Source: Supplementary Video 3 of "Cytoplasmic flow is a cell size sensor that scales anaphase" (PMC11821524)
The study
The authors film the rapid cleavage divisions of live early zebrafish embryos and ask how chromosome separation and nuclear envelope reformation in anaphase relate to cell size, and what part movement of the cytoplasm plays.

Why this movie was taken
Occasionally a cell in these embryos divides without DNA; this is one such cell, with no drug treatment mentioned. Three panels show the same field side by side. Left: fluorescent alpha-tubulin (microtubules), inverted contrast, so dark means more signal. Middle: Mito-GFP (mitochondria, from a transgenic line), also inverted, used as a tracer for the cytoplasm. Right: Mito-GFP in grey on black, overlaid with white arrows from particle imaging velocimetry, giving direction and relative size of local movement; at the end this panel is labelled as the average flow field for 110-208 s. The clock is min:s, from 00:00 to 03:15, about 6.5 s per frame over 31 frames. Mitotic stages can only be approximate without chromosomes. The embryo's stage and a scale bar are not given.

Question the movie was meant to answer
In a cell dividing without DNA, what do the microtubules do, and does the cytoplasm move, and if so when, where and in what pattern?

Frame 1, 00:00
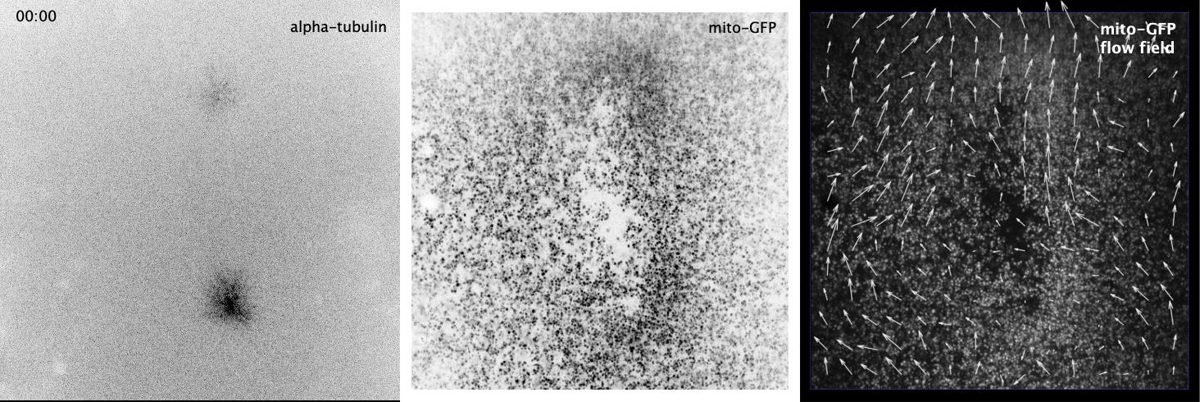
This is a blastomere of an early zebrafish embryo, a very large cell that alternates rapidly between DNA replication and mitosis with almost no growth. Normally its two centrosomes nucleate microtubules that build a spindle around the chromosomes. As Cdk1 activity falls in anaphase, the asters enlarge, and dynein and other motors acting on them help position centrosomes, nuclei and organelles for cleavage. Without DNA, there is no chromatin to nucleate microtubules or provide kinetochores, so the cell tests what centrosomes and cytoplasm can do alone. Mitochondria report cytoplasmic movement, although they can also be hauled along microtubules by motors.

At the start, the cell has two small, well-separated asters with no visible spindle between them. Their short microtubules suggest a mitotic state before aster expansion, though the stage is a guess. The upper aster is fainter, because it holds fewer microtubules or lies partly out of focus. Mitochondria fill the cytoplasm but are sparse in an irregular zone between the asters and in a small patch at the lower aster's centre; probably other material, such as membrane, occupies these spaces. The arrows mostly point toward the upper aster's end of the cell, but the mitochondria make no matching shift, so this shared direction probably reflects the reference subtracted from the flow field. No flow is organised around the two poles.

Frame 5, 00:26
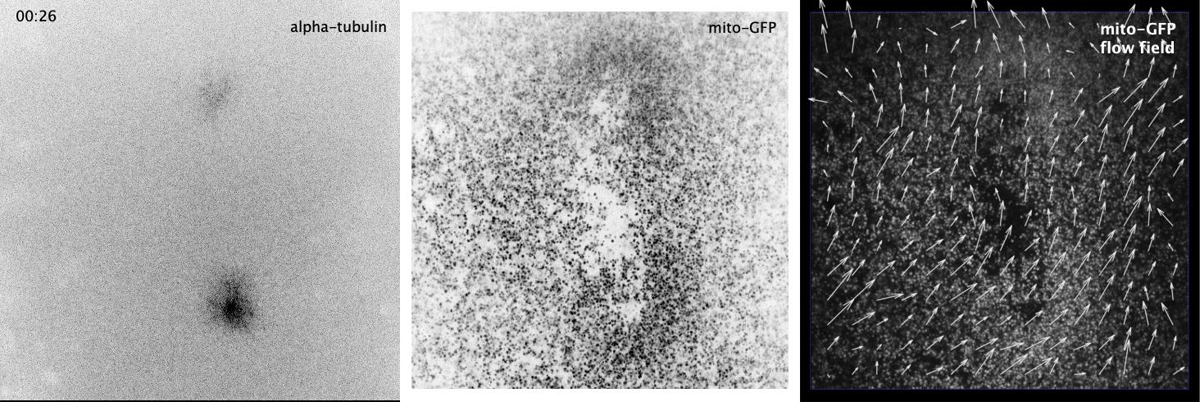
The cell is still in its compact-aster state, and the cytoplasm shows no flow organised around the asters. Over these 26 seconds both asters stay small, thickening only slightly, and hold their positions, with no microtubules visibly bridging the gap. That fits high Cdk1 activity, which in other early embryos keeps mitotic microtubules short and dynamic, though Cdk1 is not measured here.

The mitochondria jostle individually but go nowhere as a population. The pattern they form, including the sparse zone between the asters, shifts by much less than a hundredth of the pole spacing from 00:00 to 00:26. The arrows pointing toward the upper aster's end therefore report an offset in the flow field's reference and not a steady drift, while their changes of heading, such as the oblique one at 00:26, are brief wobbles shared by the whole field. Neither motor transport along astral microtubules nor mixing of the cytoplasm is detectable. This interval provides a nearly motionless baseline for any later aster-linked flow.

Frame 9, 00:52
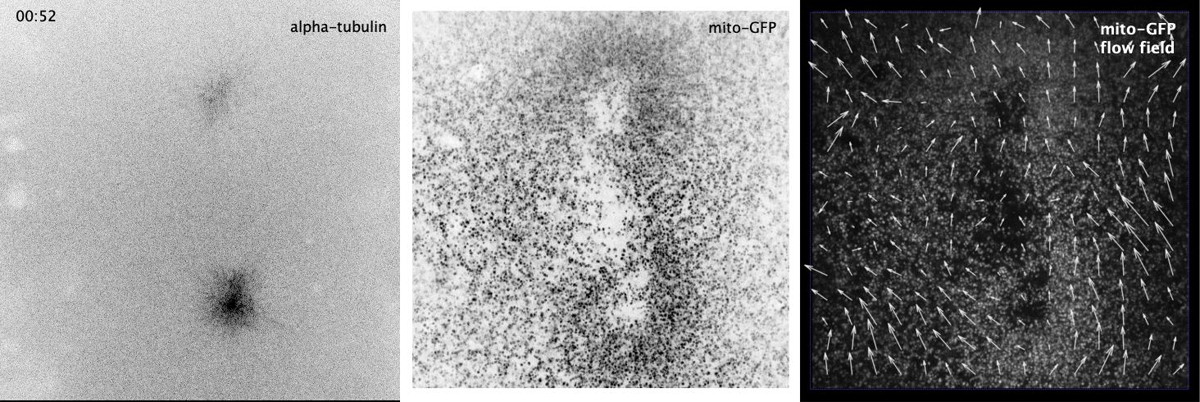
Both asters are beginning to grow, although they have no chromosomes to work on. By 00:52 the lower aster sends out longer, finer microtubules around its dense centre, and the upper one now looks fibrous instead of a faint smudge. The change is modest, and the poles have not moved apart. It probably marks the start of mitotic exit, when falling Cdk1 activity lets microtubules last longer; if so, neither DNA nor a visible spindle is needed to trigger it.

The mitochondria-poor patch at each aster's centre enlarges over the same interval, while the gap between the asters persists but becomes narrower and more broken. Growing asters may be gathering membranes such as ER through dynein, crowding mitochondria out, but neither is labelled here.

The cytoplasm as a whole still stays in place: the mitochondrial pattern at 00:52 lies almost exactly where it lay at 00:26, despite arrows that share a heading. Early aster growth and clearing at the centres have therefore begun without any detectable flow around the poles.

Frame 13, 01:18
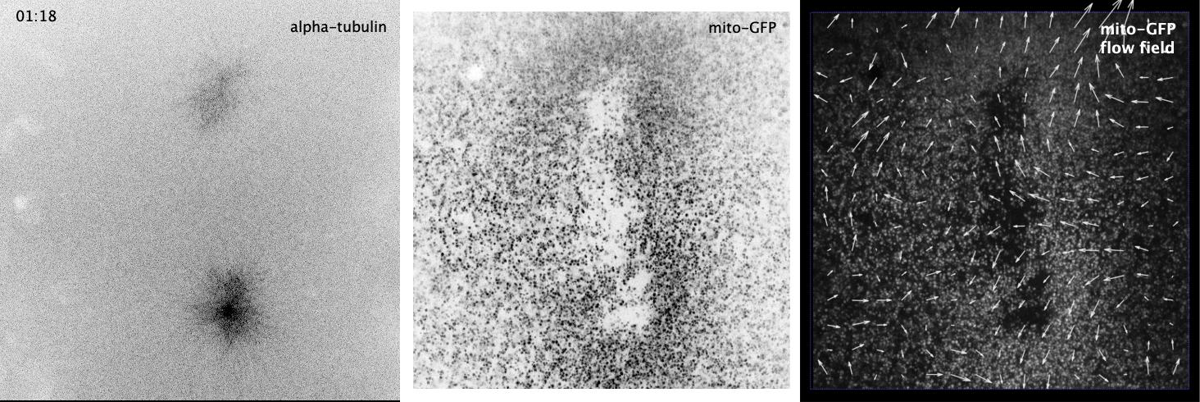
The cytoplasm starts to flow in a pattern tied to the asters. From 01:05 mitochondria in the lower half of the cell move together toward the lower aster, by about a hundredth of the pole spacing per frame, while those between the midplane and the upper aster barely move. Cytoplasm is thus being stretched along the axis, and by 01:18 mitochondria move inward between the asters to replace it, clearly from one flank and less consistently from the other.

Aster growth quickens at nearly the same time: between 00:52 and 01:11 tubulin signal around the upper centre about doubles, and the lower aster extends longer rays. The lower aster also shifts slightly away from its partner, more slowly than the mitochondria around it. The mitochondria-poor zone stretches along the axis into a longer, more continuous strip, reversing the break-up noted at 00:52.

Probably motors such as dynein pull on the lengthening microtubules, carrying cytoplasm poleward while material from the sides replaces it. Actomyosin contraction, in the cortex or in the bulk cytoplasm, could also contribute. Either way, this emerging flow requires no separating chromosomes.

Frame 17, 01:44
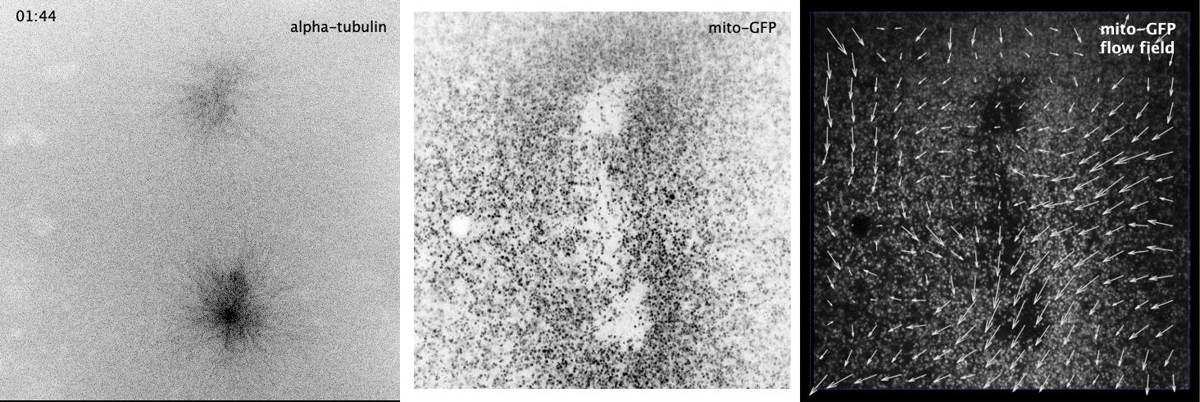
Both asters are now expanding, and the cytoplasm moves in between them throughout the interval, while the whole field also begins to drift toward the lower aster. The lower aster sends longer rays well beyond its dense centre, and the upper one becomes more clearly radial, yet their centres hardly separate. A sideways drift at 01:24 and a stronger oblique one at 01:44 make the inflow look intermittent, but with the shared movement set aside mitochondria on the two flanks keep closing on each other at a similar rate from 01:24 to 01:44, including at 01:37 when the arrows look weak.

Along the axis the lower half of the cytoplasm moves toward the lower aster and past it, faster than the rest of the field. Between the midplane and the upper aster mitochondria lag behind the drift without actually approaching that aster, so the flow is lopsided.

Mitochondria encroach on the sparse strip between the asters, narrowing it, while the two clear patches at the lower aster merge into one. Probably the growing asters collect membrane at their centres and pull cytoplasm poleward, drawing in replacement from the sides. Whether the added drift is movement of the whole cell cannot be told without its edges.

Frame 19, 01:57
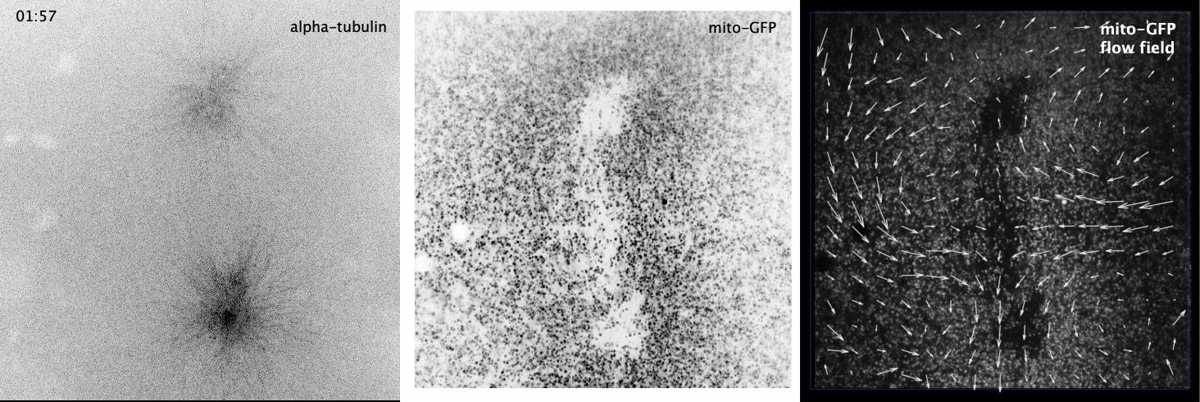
The aster-linked flow strengthens: over this interval the inward movement between the asters grows by more than half. By 01:57 mitochondria stream inward from both flanks, meet near the axis and divide, strongly toward and past the lower aster, where they fan out, and only weakly toward the upper one. That weak upper branch appears relative to a shared drift toward the lower aster; mitochondria do not yet gain on the upper aster itself. On one flank they also travel back from beside the upper aster and turn inward, almost closing a loop; the opposite flank returns less clearly.

The one-way stream of 01:44 eases by 01:50 without disappearing, while inflow and flow toward the lower pole persist, so a broader movement is superimposed on the aster-linked flow.

The asters extend slightly longer rays, but their centres barely move. Mitochondria pass outward beyond the lower centre, so minus-end transport onto the centrosome cannot by itself explain the pattern. Probably dynein-linked cargo drags fluid along the microtubules, although cortical flow toward the equator could drive a similar loop. The mitochondria-poor strip becomes more continuous again; no chromosomes are needed for this organised flow.

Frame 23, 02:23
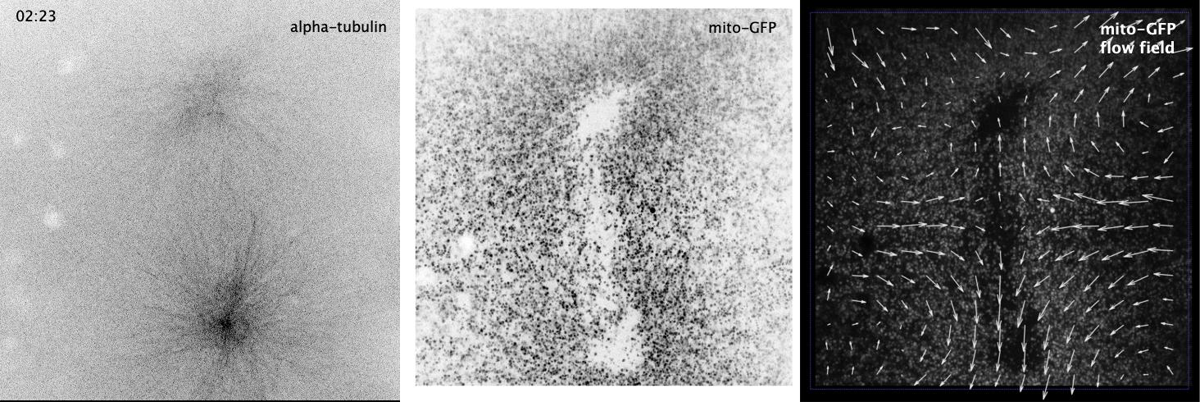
The cytoplasm keeps pouring in at the midplane and parting along the axis, more strongly than at 01:57. A brief oblique drift sweeps across much of the cell at 02:10, on top of a pattern that continues beneath it. By 02:23 mitochondria approach from both flanks and part, some toward and past the lower aster at close to a fifth of the pole spacing per minute. The arrows also show a clear branch toward the upper aster, curling outward on one side, but it is clear only relative to the shared drift: measured against that faint aster, the mitochondria roughly hold their distance. Return flow elsewhere is patchy, so closed loops are not established.

Both asters lengthen their microtubules. Rays from the lower one reach well into the gap, together with a dense tuft and one long bundle aimed toward its partner. The lower aster moves outward more slowly than the mitochondria beside it, so cytoplasm passes this pole instead of merely being carried with it.

Motors hauling organelles along these longer microtubules probably drag fluid poleward and draw replacement in at the midplane. Actomyosin remains possible: in frog egg extract, contraction of bulk actomyosin drives a similar flow away from the midplane (PMC13640693). In cells with DNA, such flow could assist chromosome separation, but this cell cannot test that directly.

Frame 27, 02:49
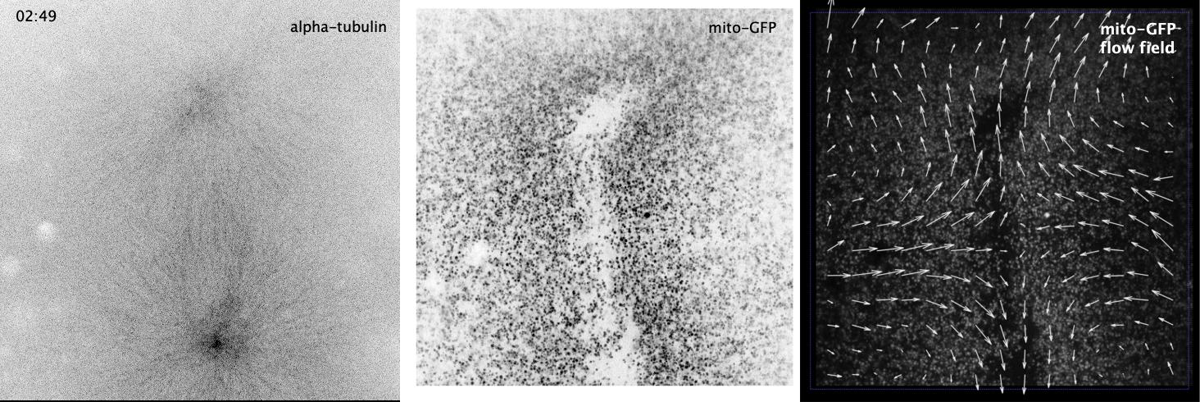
The asters have grown until their microtubules span the gap between them, and the cytoplasm now flows toward both poles. The midplane, nearly empty of microtubules at the start, is filled by long fine rays from both sides, while the lower aster's core looks less dense. This fits continued mitotic exit. In other large embryonic cells, such aster meeting zones help place the furrow, but no furrow is visible here.

The lower aster shifts steadily outward while the upper one hardly moves, so the poles are separating, by nearly a tenth since 02:23, without chromosomes. The lower aster now moves as fast as the mitochondria around it or slightly faster, where earlier they streamed past it, and its clear patch travels with it. Such co-movement of asters and organelles is known from frog egg extract and suggested in zebrafish (PMC7759381); here pulling on the aster probably adds to any carriage by the flow.

Inflow from both flanks persists throughout at a steady rate. What changes is the shared drift toward the lower aster, which fades from about 02:36, so mitochondria between the midplane and the upper aster now really approach it. The arrows exaggerate this into a stream running past the upper aster. Mitochondria narrow and break up the sparse strip at the midplane, probably carried in by the inflow. The return flow seen earlier has faded, so closed loops remain unproven.

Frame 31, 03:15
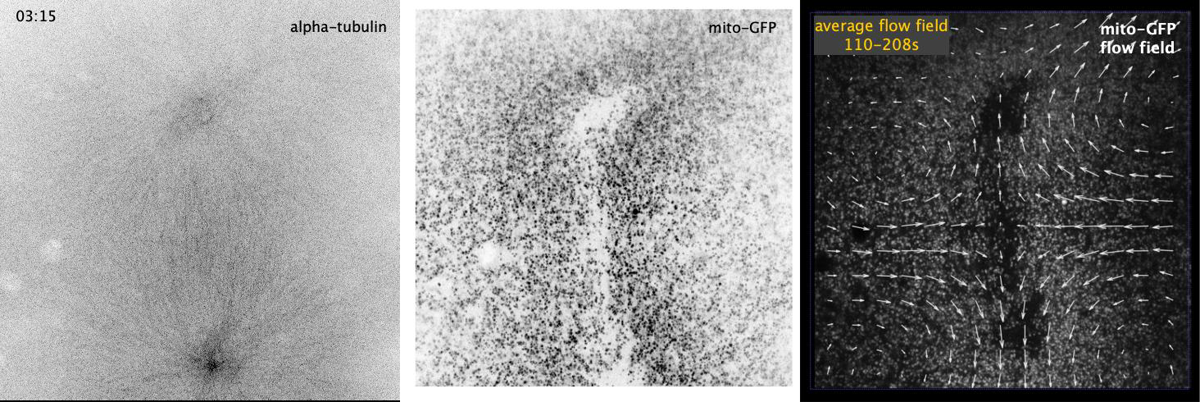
The cytoplasm keeps its inflow at the midplane and its movement toward both poles to the end, without chromosomes. At 02:55 mitochondria converge from both flanks and part along the axis. At 03:02-03:08 the arrows suggest one broad stream toward and past the upper aster, but they overstate it: the drift that had favoured the lower aster has stopped, leaving a somewhat slower lower branch and a real, weaker upper one, with inflow undiminished. The final arrows are an average from 110 s onward, not flow at 03:15. With transient drift reduced, they show strong midplane inflow, divergence toward both asters and, beside the upper aster, outward and weak return flow that partly closes a loop on one flank.

The poles continue to part and are now about a fifth farther apart than at the start, although the upper centre is hard to place. The lower aster moves outward faster than the mitochondria around it, so local flow alone does not account for its movement; pulling on its outer microtubules or pushing in the midzone could add to it. The asters extend further at their edges, their microtubules bowing across the midzone, while their cores thin and the upper centre opens into a ring, perhaps around gathered membrane. No furrow is visible.

Growing asters therefore coincide with organised flow without DNA. Dynein-linked organelle transport is a likely driver, but neither motors nor actomyosin are tested here.

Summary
This zebrafish blastomere organised its cytoplasm with two microtubule asters and no DNA. From 00:00 to 00:52 the asters were compact, no spindle was visible, and the mitochondria stayed in place; the arrows' shared early heading is an offset in their reference, not a drift. The asters grew slightly by 00:52 and faster from about 00:58 to 01:11, probably as falling Cdk1 activity let microtubules last longer. From 01:05 cytoplasm moved toward the lower aster, and inflow between the asters followed by 01:18. That inflow persisted beneath shared drifts and grew by more than half around 01:57. By 02:23 mitochondria passed the lower aster at close to a fifth of the pole spacing per minute; real approach to the upper aster came only as the shared drift faded, from about 02:36. Long microtubules filled the gap by 02:49. The asters kept nearly constant spacing until about 01:44, then parted to roughly a fifth more by 03:15, mostly after 02:23, although the upper centre is hard to place. Motors moving organelles along growing asters probably drag the fluid, but neither motors nor actomyosin were imaged.

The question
The movie answers this clearly for pattern and timing, less so for cause. Without DNA, both asters still expand (compare 00:00, 01:44 and 03:15), and their microtubules come to span the gap. The cytoplasm moves inward at the midplane and outward along the axis toward both poles, clearest in the 110-208 s average shown at 03:15, and more strongly toward the lower pole for most of the movie. Return flow is convincing only beside the upper aster on one flank. Flow begins within about 20 seconds of the asters' faster growth. The study's movie of another dividing cell, at the four-cell stage, shows the same inflow and parting in anaphase, so the pattern here resembles an ordinary division. Chromosomes are therefore not required for the flow in this cell. One untreated cell cannot show that asters cause it: bulk actomyosin drives a similar flow in frog egg extract (PMC13640693).

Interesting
First, mitochondria stay sparse at the aster centres and along the axis, even as the flow passes through, and the centres begin clearing before any flow is detectable. Gathered ER or other membrane may exclude them. The exclusion is clear, its cause a guess; an ER marker with mito-GFP, with and without dynein inhibition, would test it.

Second, the upper aster's dense centre opens into a ring by 03:15, while the lower keeps a compact core with a tuft of microtubules facing its partner. The ring could surround membrane, or mark centrosome components separating for the next cycle; in the study's other movie of a cell without DNA, an expanded aster later resolves into two foci. I have low confidence, since the upper aster is faint and may be out of focus; z-stacks with a centriole marker would tell.

Third, the poles part mainly after organised flow begins. Mitochondria first stream past the lower aster, but from about 02:36 it moves as fast as they do or faster, so local flow alone does not explain its movement. Aster pulling or midzone pushing could contribute; in worm embryos without nuclei, asters space themselves through dynein (PMC10627822). The late parting is moderately sure, its cause unknown; severing microtubules by laser between the asters or on their outer sides, while tracking poles and flow, could distinguish these.

